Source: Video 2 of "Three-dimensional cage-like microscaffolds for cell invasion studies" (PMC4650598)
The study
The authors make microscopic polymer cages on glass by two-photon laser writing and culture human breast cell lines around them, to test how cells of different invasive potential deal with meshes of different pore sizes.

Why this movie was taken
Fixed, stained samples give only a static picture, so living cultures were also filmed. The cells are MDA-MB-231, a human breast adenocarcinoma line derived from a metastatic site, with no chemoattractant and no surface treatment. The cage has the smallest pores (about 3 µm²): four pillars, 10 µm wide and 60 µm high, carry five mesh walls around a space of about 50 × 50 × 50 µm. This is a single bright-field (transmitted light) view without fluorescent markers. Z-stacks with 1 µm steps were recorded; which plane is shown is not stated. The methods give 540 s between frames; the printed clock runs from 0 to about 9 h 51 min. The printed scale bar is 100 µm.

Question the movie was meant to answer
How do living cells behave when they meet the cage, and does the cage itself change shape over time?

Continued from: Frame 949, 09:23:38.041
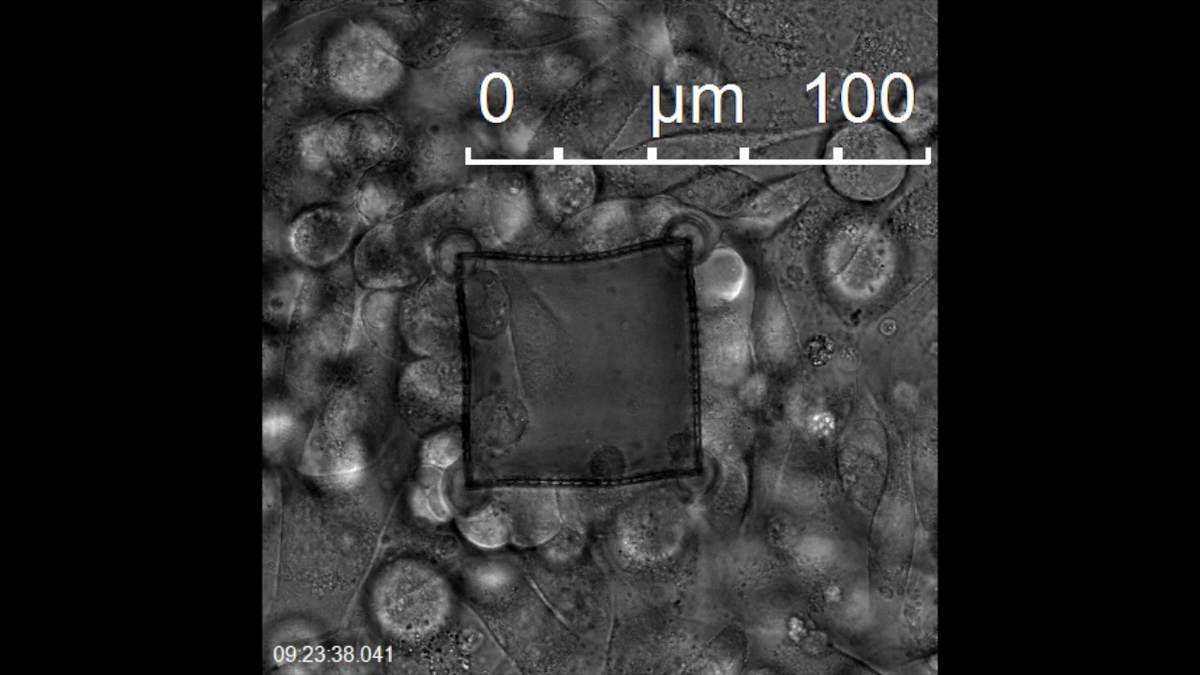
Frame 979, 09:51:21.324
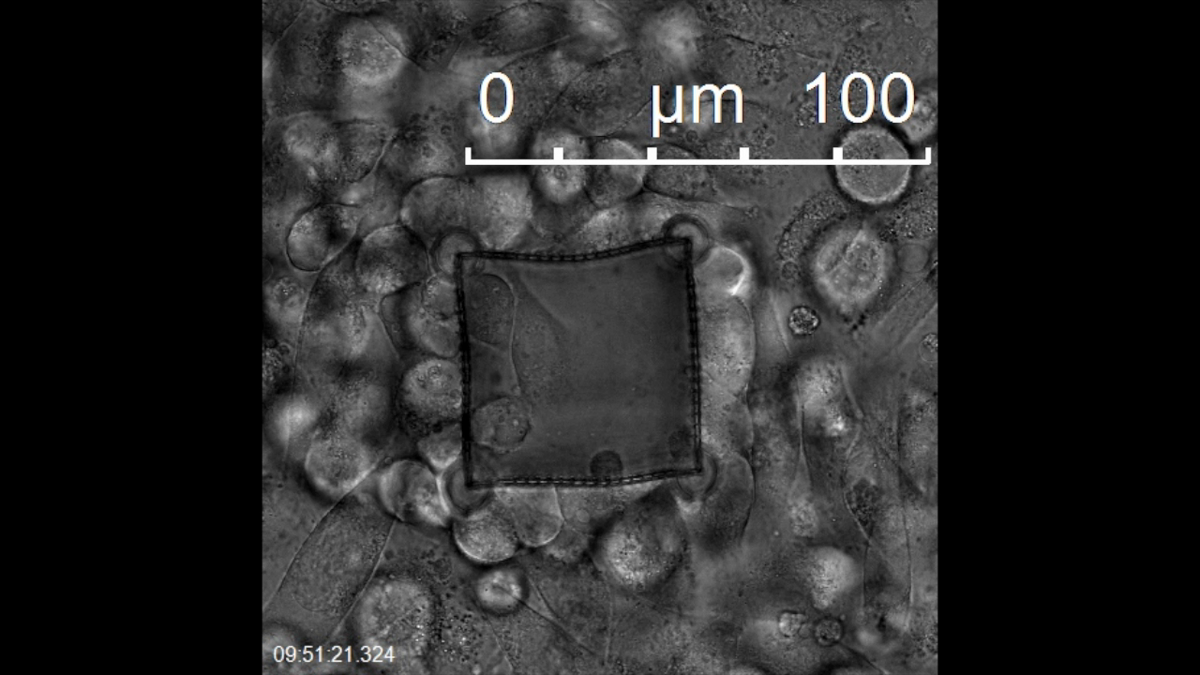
One cell at the pillar ends the recording perhaps mostly inside the cage, while the others hold only lobes there. The granular strip from the adjoining wall has become a spread body roughly 30 µm long and 13 µm wide. A pale oval about 8-10 µm across, fringed by granules, lies in it at 09:42 and 09:51 and resembles a nucleus. The contrast is faint and no nucleus was seen crossing, so whole-cell entry is possible, not shown.

The older foothold's irregular inner edge rounds into a dome about 12 µm across, so I was probably wrong to suggest respreading; cortical tension seems to dominate. Near the pillar, the smaller lobe becomes smoother and enlarges slightly, to roughly 10 by 15 µm. Cytoplasm may be flowing in, though sharper focus could exaggerate this. The collapsed protrusion and the corner patch stay small domes.

Outside, spindle-shaped neighbours beyond an adjoining wall lose their long shape between 09:32 and 09:42, leaving oval bodies, as expected when adhesions release and actomyosin pulls the ends in. The line across the rounded neighbour persists without chromosome separation, which argues further against metaphase.

The walls still keep their curves. Over nearly ten hours, their bowing changes by no more than about 0.4 µm, suggesting that the mesh resists these cell forces.

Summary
MDA-MB-231 cells probe the cage by pushing cytoplasm through or beside its mesh, probably using actin-driven extension, adhesion and actomyosin contraction. One side-wall foothold, already inside at 00:00, rounds into a dome by 01:14, flattens into a lamella from 01:41, narrows from about 03:41 and rounds again by 05:04. It extends a pointed lobe about 23 µm inward by 07:32 and rounds a third time by 08:46. Other processes fail: one at the opposite wall collapses between 00:27 and 00:37, one at an adjoining wall at 05:14, and one beyond the foothold at 08:55. Beside a pillar, a granular process enters from the adjoining wall at 05:14 and never rounds; by 09:51 it is a spread body about 30 µm long. A neighbouring side-wall lobe, seen from 04:37, also remains, as does a small corner patch. Outside, neighbours crawl, retract their tails, wrap pillars and round up; one, blebbed at 06:28, is probably dying. The walls keep their initial curves.

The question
The movie answers partly. Living cells gather against the cage and send dynamic processes inside without a lure, as at 02:09, 05:04, 07:14 and 09:51. The authors label two routes, entry through a single pore and by exploiting a pillar. For the pore, only lobes are seen and partial entry is all I can support. For the pillar, the spread body contains a faint nucleus-like oval from about 09:14, so a cell may have come mostly inside, but no crossing is resolved. For the cage, the answer is clearer: between 00:00 and 09:51 it shifts about 3.5 µm as a whole, probably stage drift, while wall bowing changes by at most about 0.4 µm and width by about as much. Brief or out-of-plane bending could be missed, and no cell-free cage is shown.

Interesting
First, rounded lobes often face rounded bodies across the mesh (05:04, 07:23), whereas the pillar-side cell stays spread. The pore may stop the nucleus while the pillar edge offers grip or a wider gap. I am moderately confident in the contrast, not in the cause. Membrane and nuclear labels with confocal stacks would test it; lowering lamin A/C would test whether a softer nucleus passes.

Second, the main foothold rounds three times (near 01:14, 05:04 and 08:46), and other processes collapse within nine minutes. Adhesion may repeatedly lose to cortical tension. The rounding is fairly secure, its cause a guess. Imaging actin and paxillin, with blebbistatin or altered adhesive coating, would test it; if tension drives it, blebbistatin should give fewer roundings.

Third, some outside cells stay spherical for long periods without dividing, one from 07:32 to 09:51. Straight lines across two spheres look like metaphase plates, but some run past the rim, so overlapping cell edges are likelier. Delayed mitosis, weak adhesion or imaging stress could all explain the rounding, and my confidence in any is low. A histone marker, a viability dye and lower light exposure would separate these.

